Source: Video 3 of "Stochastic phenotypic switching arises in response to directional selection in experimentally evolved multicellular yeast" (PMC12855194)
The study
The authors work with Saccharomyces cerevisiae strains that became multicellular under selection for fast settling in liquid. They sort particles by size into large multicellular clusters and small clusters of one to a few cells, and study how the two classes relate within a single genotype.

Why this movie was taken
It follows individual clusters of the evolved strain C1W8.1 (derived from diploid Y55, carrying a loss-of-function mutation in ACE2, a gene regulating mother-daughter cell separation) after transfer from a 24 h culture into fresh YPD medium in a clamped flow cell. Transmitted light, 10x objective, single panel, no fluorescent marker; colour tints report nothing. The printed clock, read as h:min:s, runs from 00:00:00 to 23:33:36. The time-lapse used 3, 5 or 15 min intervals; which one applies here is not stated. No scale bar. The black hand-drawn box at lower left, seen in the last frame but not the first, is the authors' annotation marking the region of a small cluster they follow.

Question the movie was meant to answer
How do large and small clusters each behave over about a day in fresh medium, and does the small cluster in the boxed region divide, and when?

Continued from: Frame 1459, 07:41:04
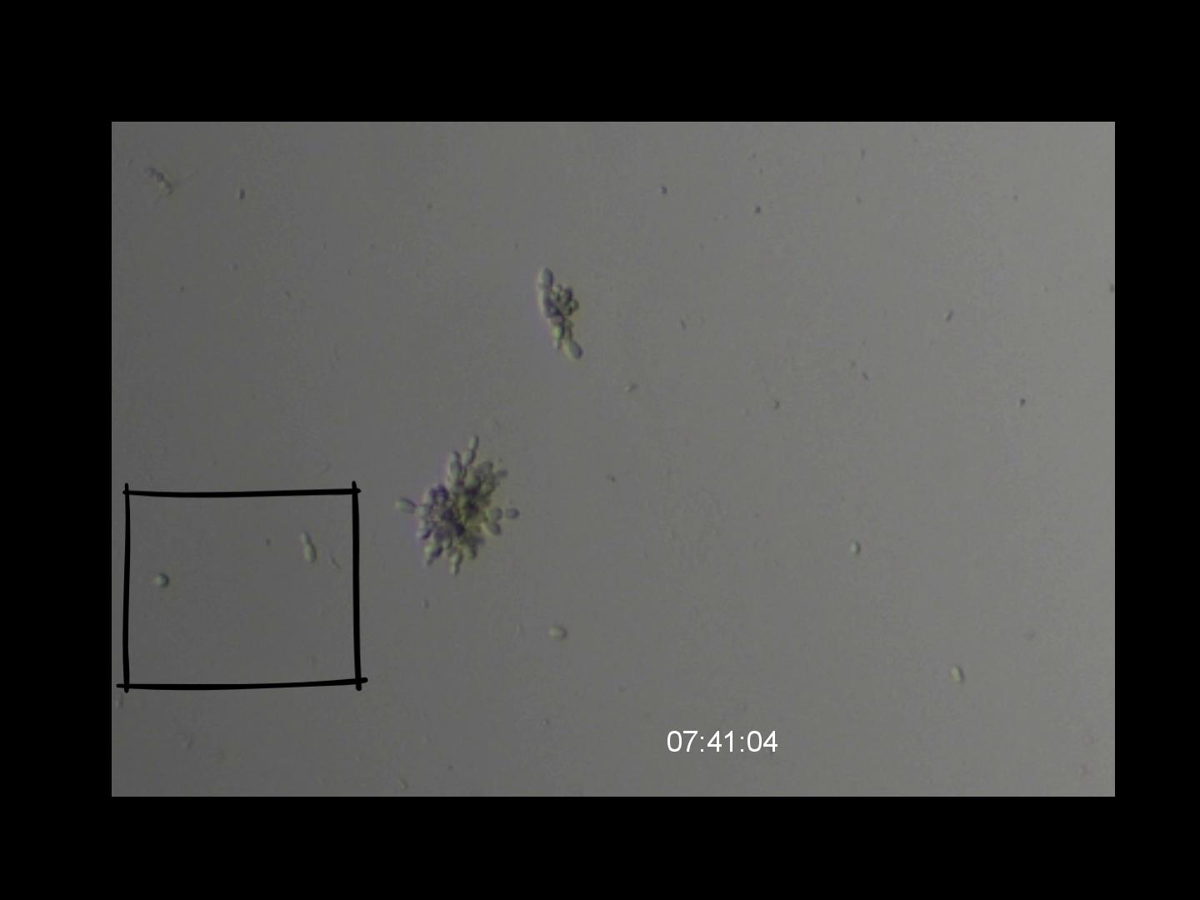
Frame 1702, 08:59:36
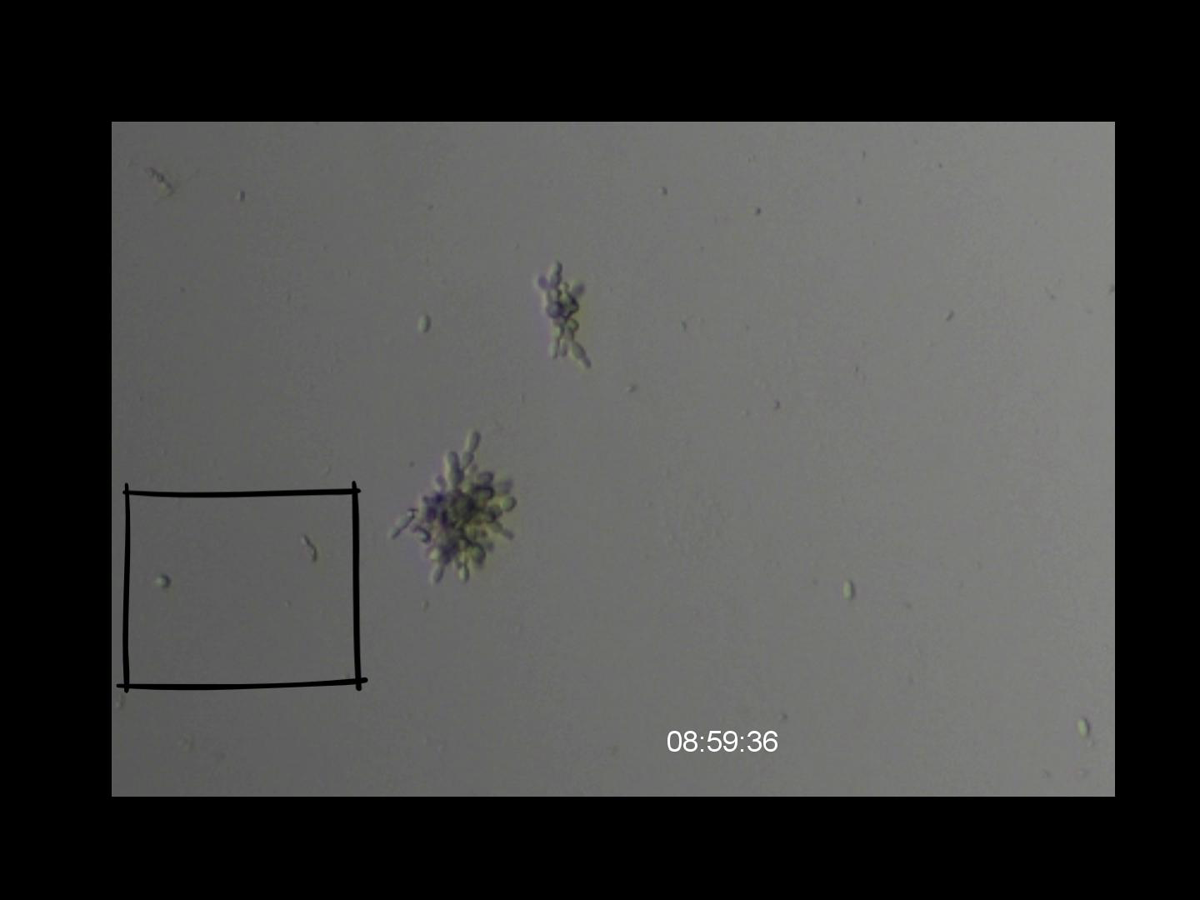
Both anchored clusters go on budding without shedding a visible branch, in nearly eighty minutes, roughly one division cycle in rich medium. The branched chain shows it best: its compact outline opens into separate arms at both ends, with the lower arm extended by a slender new tip and the upper end forked, and its outline grows by about a third. Buds that stay attached for lack of Ace2 are probably becoming new branches, so this small fragment is starting to acquire the radiating form of a large one.

The nearer cluster's margin fills in with larger cells. Between about 8:30 and 8:47 its left arm swings downward and the lone cell projecting on the opposite side folds in. Crowded growth may be pushing branches aside, or the cluster may be tilting; either way the junctions hold.

In the box, the mother and her small daughter shrivel. From about 8:00 to 9:00 the outline loses over 40% of its area and its bright centre fades, while its length holds, so this is thinning rather than tilting. The round cell nearby keeps its size and brightness, which argues against a focus change. Other yeast shrink as they die (PMC8689514), so this pair has probably died after its early division.

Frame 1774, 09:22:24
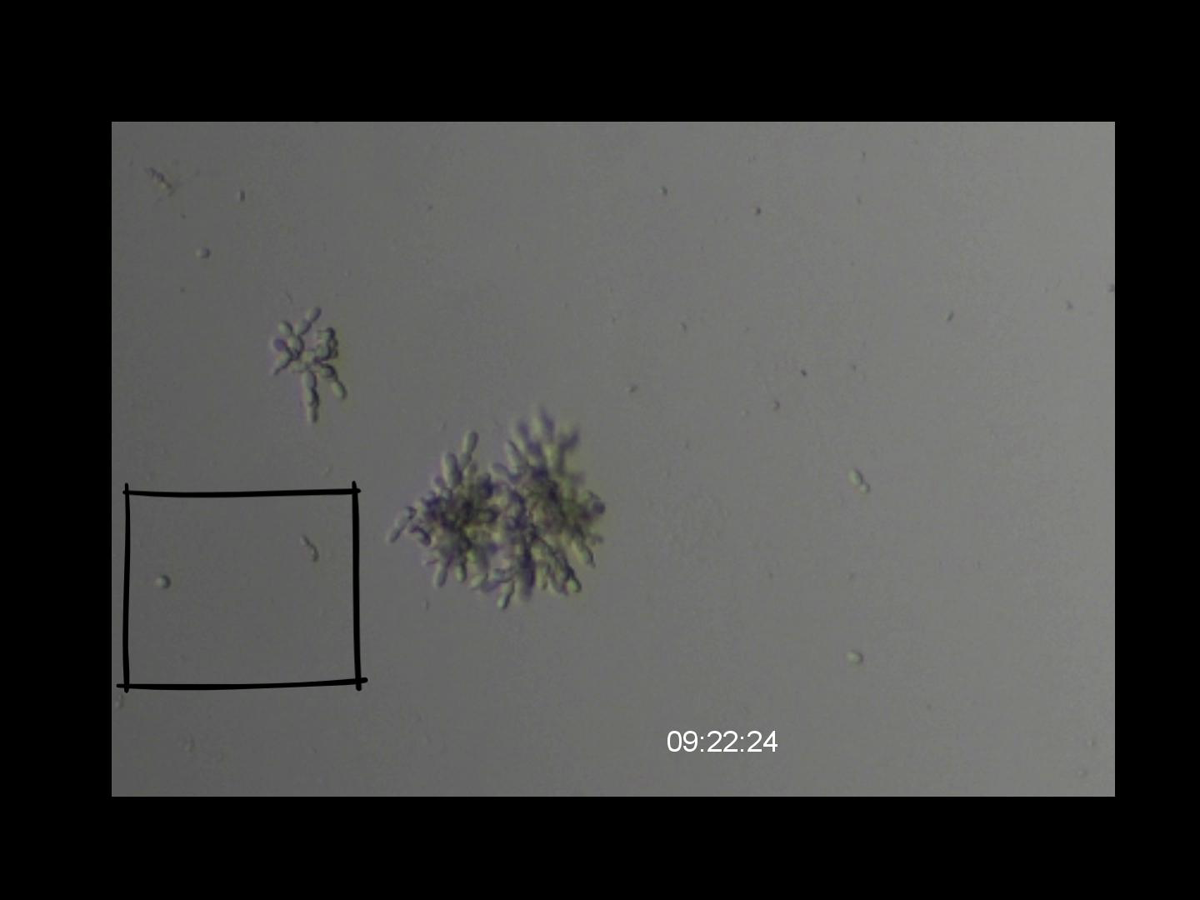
Flow and collision, not division, reshape this population. By 9:02 a large cluster lies against the nearer one, far too suddenly to have grown there, so it was carried in. It stays for at least twenty minutes, probably because its arms lodge among the resident's or it settles on the surface. Lasting contact alone need not mean flocculation, and without Ace2 a true cluster is held by its undigested septa.

Between 9:17 and 9:22 the visitor turns while the resident keeps its place and left arm. In the same step the branched chain vanishes from its site and an open group of about a dozen cells appears nearer the box. Similar size and matching timing suggest the chain came loose and rolled over, exposing branches, though replacement by an immigrant remains possible. If so, my "anchored" label was only temporarily true.

In the box, small bodies arrive by 9:14, one touching the chain like a side bud, but are gone by 9:22. The chain and single cell remain undivided.

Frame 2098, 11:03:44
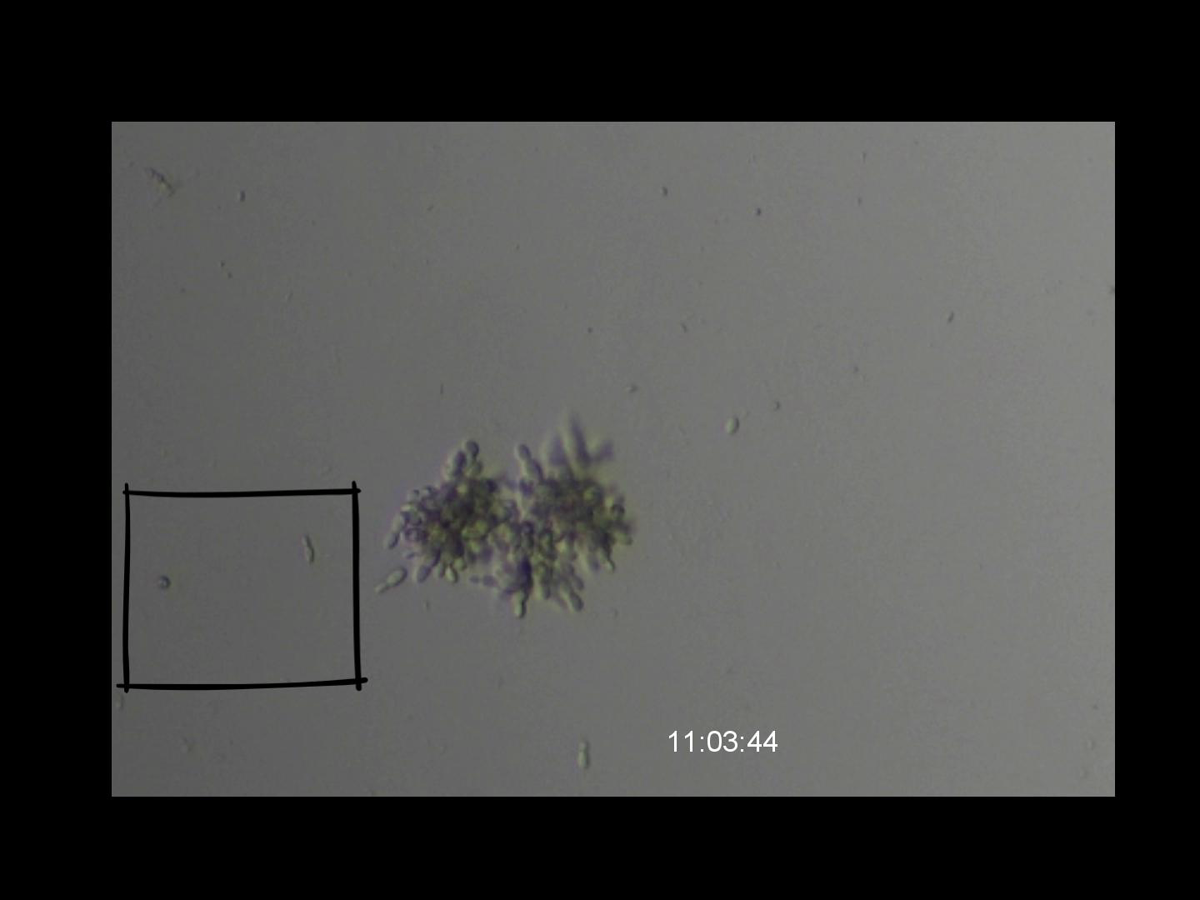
The two touching large clusters keep proliferating over these hundred minutes, about one budding cycle in rich medium. The resident's top branch changes from a narrow chain into a thicker, forked end, and both centres become more crowded. The outline widens only modestly, so many daughters are probably filling gaps or growing above and below the focal plane, although tilting also changes the view.

The visitor shifts and opens a cleft against the resident by 9:55, then the cleft narrows as both fill in. Its mobility suggests two separate family trees wedged together, not a fused body. A loose cell group lies beside the resident's left edge at 10:46 and an elongated one lies below it at 11:03; either could be shed or washed in. The open small cluster is gone by 9:25, too fast for anything but transport, ending that growth record.

In the box, a body beside the shrunken pair at 10:13 leaves by 10:30, so it was not a retained daughter. At 11:01, within one imaging step, the round cell loses about a quarter of its area and its bright centre turns dark, while the pair beside it does not change. Yeast dying in other cultures shrink by a similar 25-28% (PMC8689514), so this cell has probably died too, about nine and a half hours after its last visible daughter left.

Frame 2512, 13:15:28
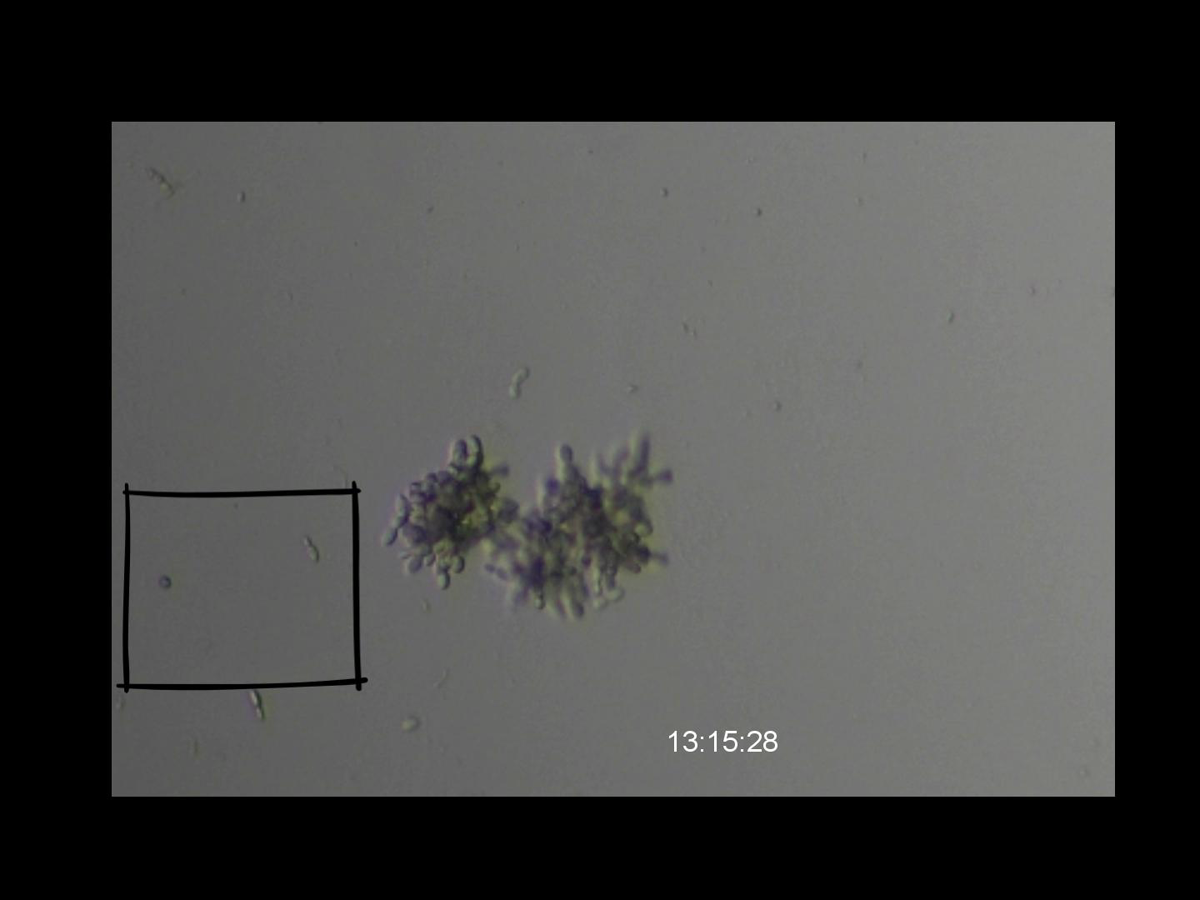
Growth in both large clusters is modest in this interval, and the biggest change is movement. Before 11:26 the visitor pulls away from the resident and turns, widening the cleft. It then keeps nearly the same branch pattern, with its outer tips spreading slightly and another small slide by 12:52. A mobile, intact visitor further supports two wedged family trees. The resident's outer edge changes little, but its upper branch gains a second finger between about noon on the clock and 12:45, probably by budding, and at about 13:02 its core rearranges in one step, which is tilting.

Two hours could allow a full division cycle, so such small outward gains suggest slower proliferation. Glucose depletion or crowding could cause this, but growth out of the focal plane could hide new cells.

The elongated group below the resident is gone by 11:26. From 12:52 to 13:05 a pale two-cell chain slides along the resident's lower edge toward the visitor, so a similar chain newly beside the visitor at 13:15 is probably this drifter rather than a shed branch.

In the box, bodies near the pair at 11:46 leave by 12:09. The pair and the round cell stay shrunken and dark, with no new bud, so the change was not a passing focus effect.

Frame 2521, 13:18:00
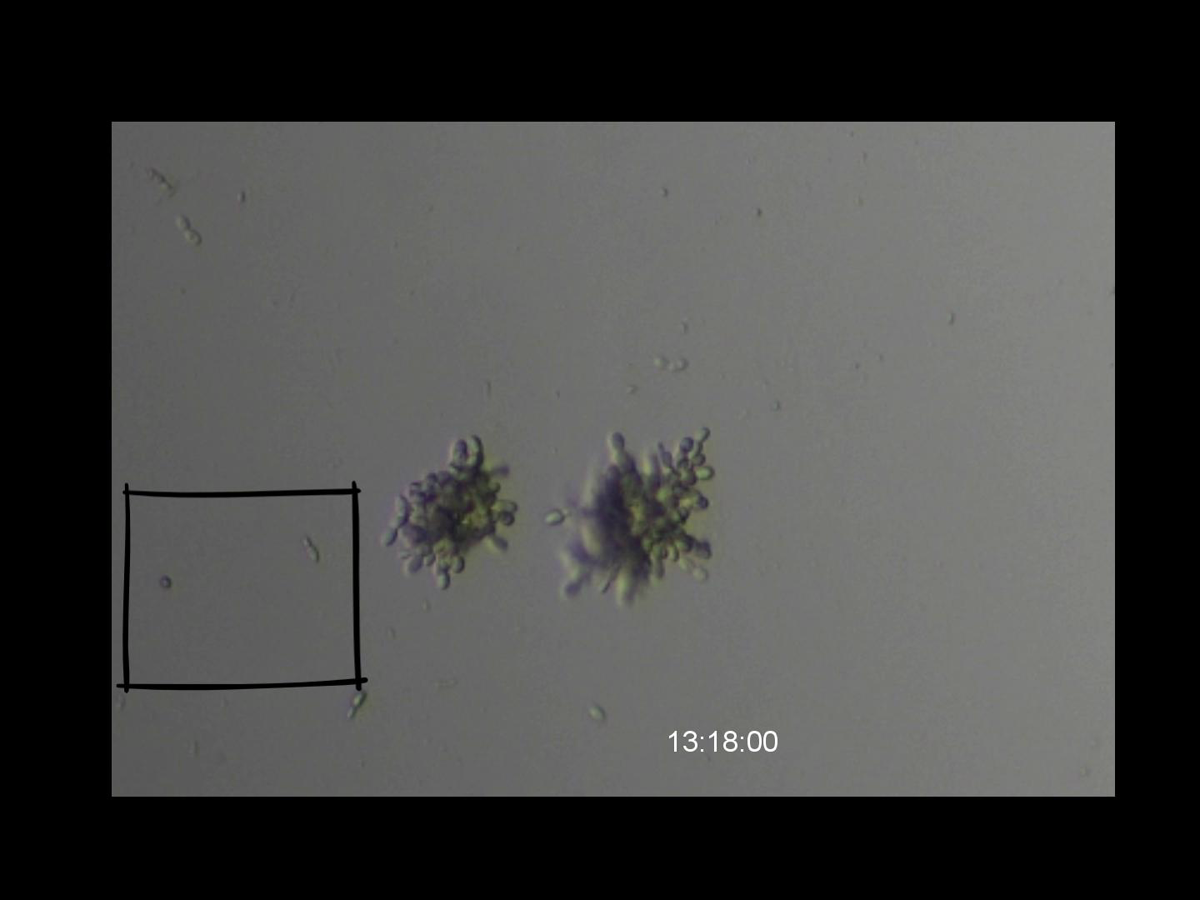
The two large clusters come apart as whole bodies. Within one imaging step the visitor slides away from the resident and tilts, most likely pushed by flow. It is probably the same cluster, because its top cell, forked upper arm and lower side arm shift together. The far arms come into focus while the near side blurs and looks narrower, so the newly distinct cells there are revealed, not born.

The resident keeps its place and two-fingered top, and its freed side still carries capped arms, with no obvious branch torn off. Such clean parting after about four hours of contact strongly supports two wedged family trees, each held by its own uncut septa, over any strong flocculation. A lone cell beside the visitor could be an arm tip or a drifter.

The pale chain near the resident is gone and similar short chains appear elsewhere, which fits drifting better than attachment. The boxed chain and single cell remain undivided.

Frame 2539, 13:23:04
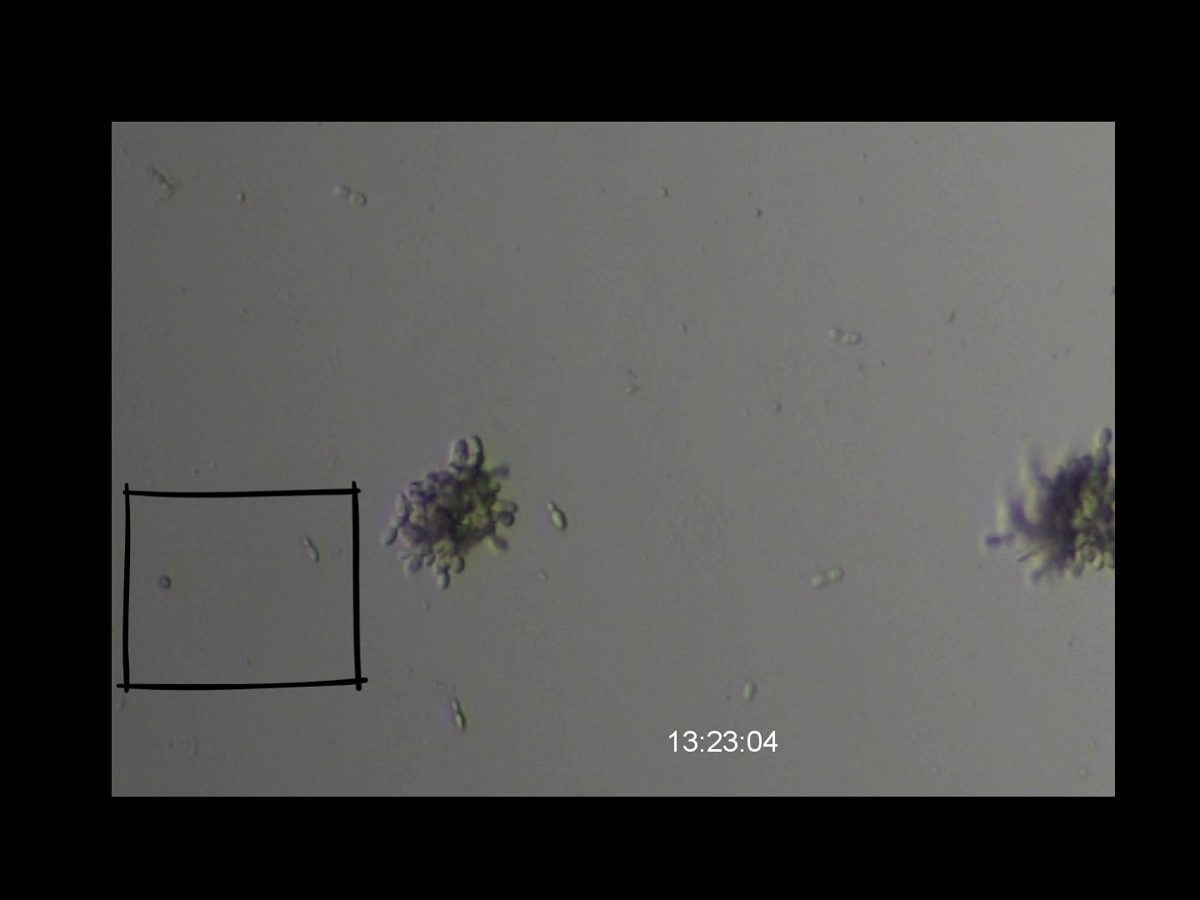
Flow is carrying the freed visitor away, now that it is no longer wedged against the resident. In one imaging step it travels several of its own widths and is already partly out of view. Several small drifting cells and pairs probably shift the same way, but by less than half as far. Near a surface, flow is slowest, so a tall cluster probably catches faster fluid than cells lying close to the bottom. Its arms still travel as a bundle, as expected with uncut septa.

The lone cell that lay beside the visitor stays at the same spot, turned, and now looks two-part. Because it does not leave with the cluster, it was not an arm tip. It lies where the two clusters had been in contact, so it could be a small piece freed from either one as they parted, or a drifter that had lodged between them; its origin was hidden.

The resident keeps its branches and position, and the boxed chain and single cell also stay put, undivided. Adhesion can hold living or dead cells, so staying put says nothing about viability.

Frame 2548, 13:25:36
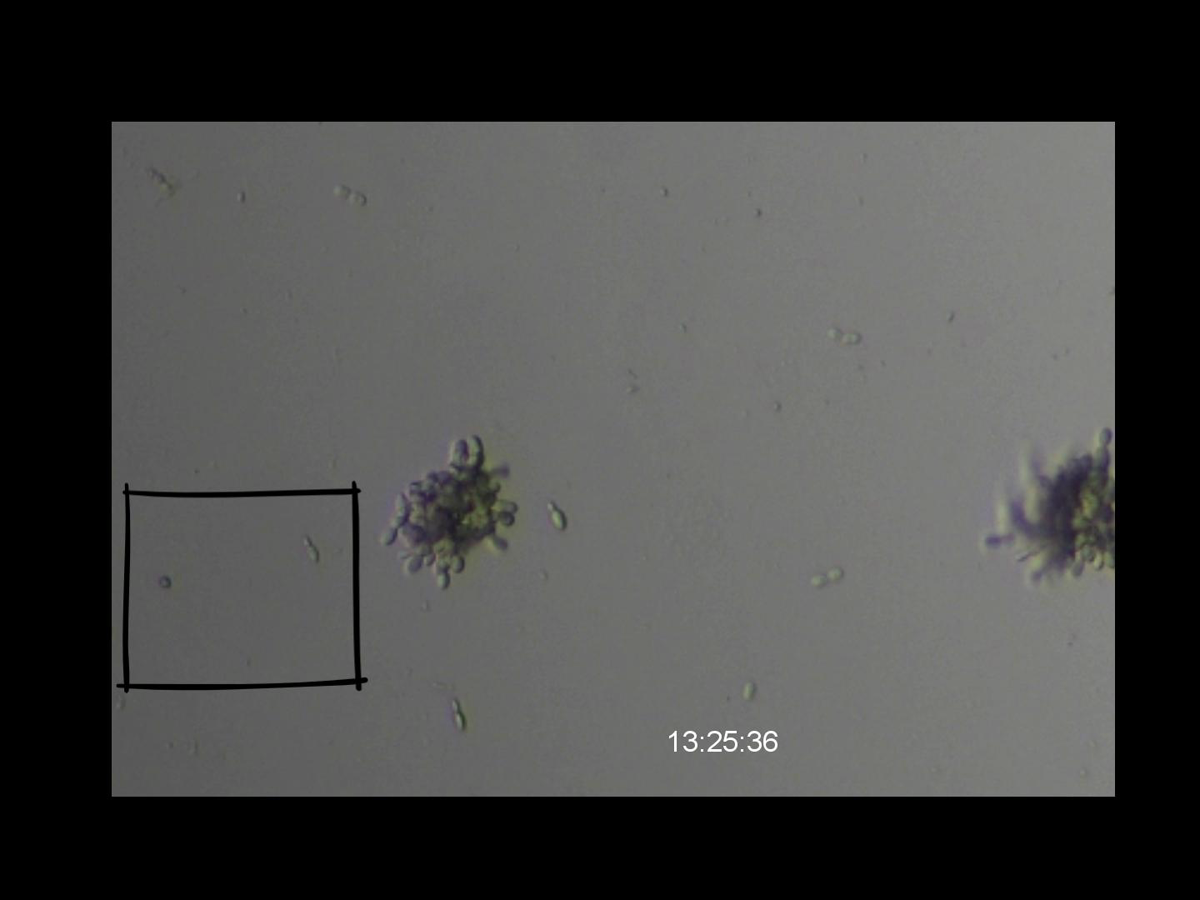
No cell or cluster visibly changes here: the resident keeps every arm, the departing visitor stays at the same point with the same blurred arms, and the boxed chain and single cell remain undivided. Even the loose cells and pairs, probably drifting a step earlier, hold their positions and tilt. This is most likely the same capture shown twice, as expected from roughly five-minute sampling, so the visitor's halt does not show that the flow stopped or that it re-attached.

The interval therefore adds no new evidence about growth or viability. The two-part cell left between the large clusters, with a narrow end joined to a larger body, could be a mother with a bud or with a daughter retained for lack of Ace2. Only enlargement of the small part in later frames would show that it is growing.

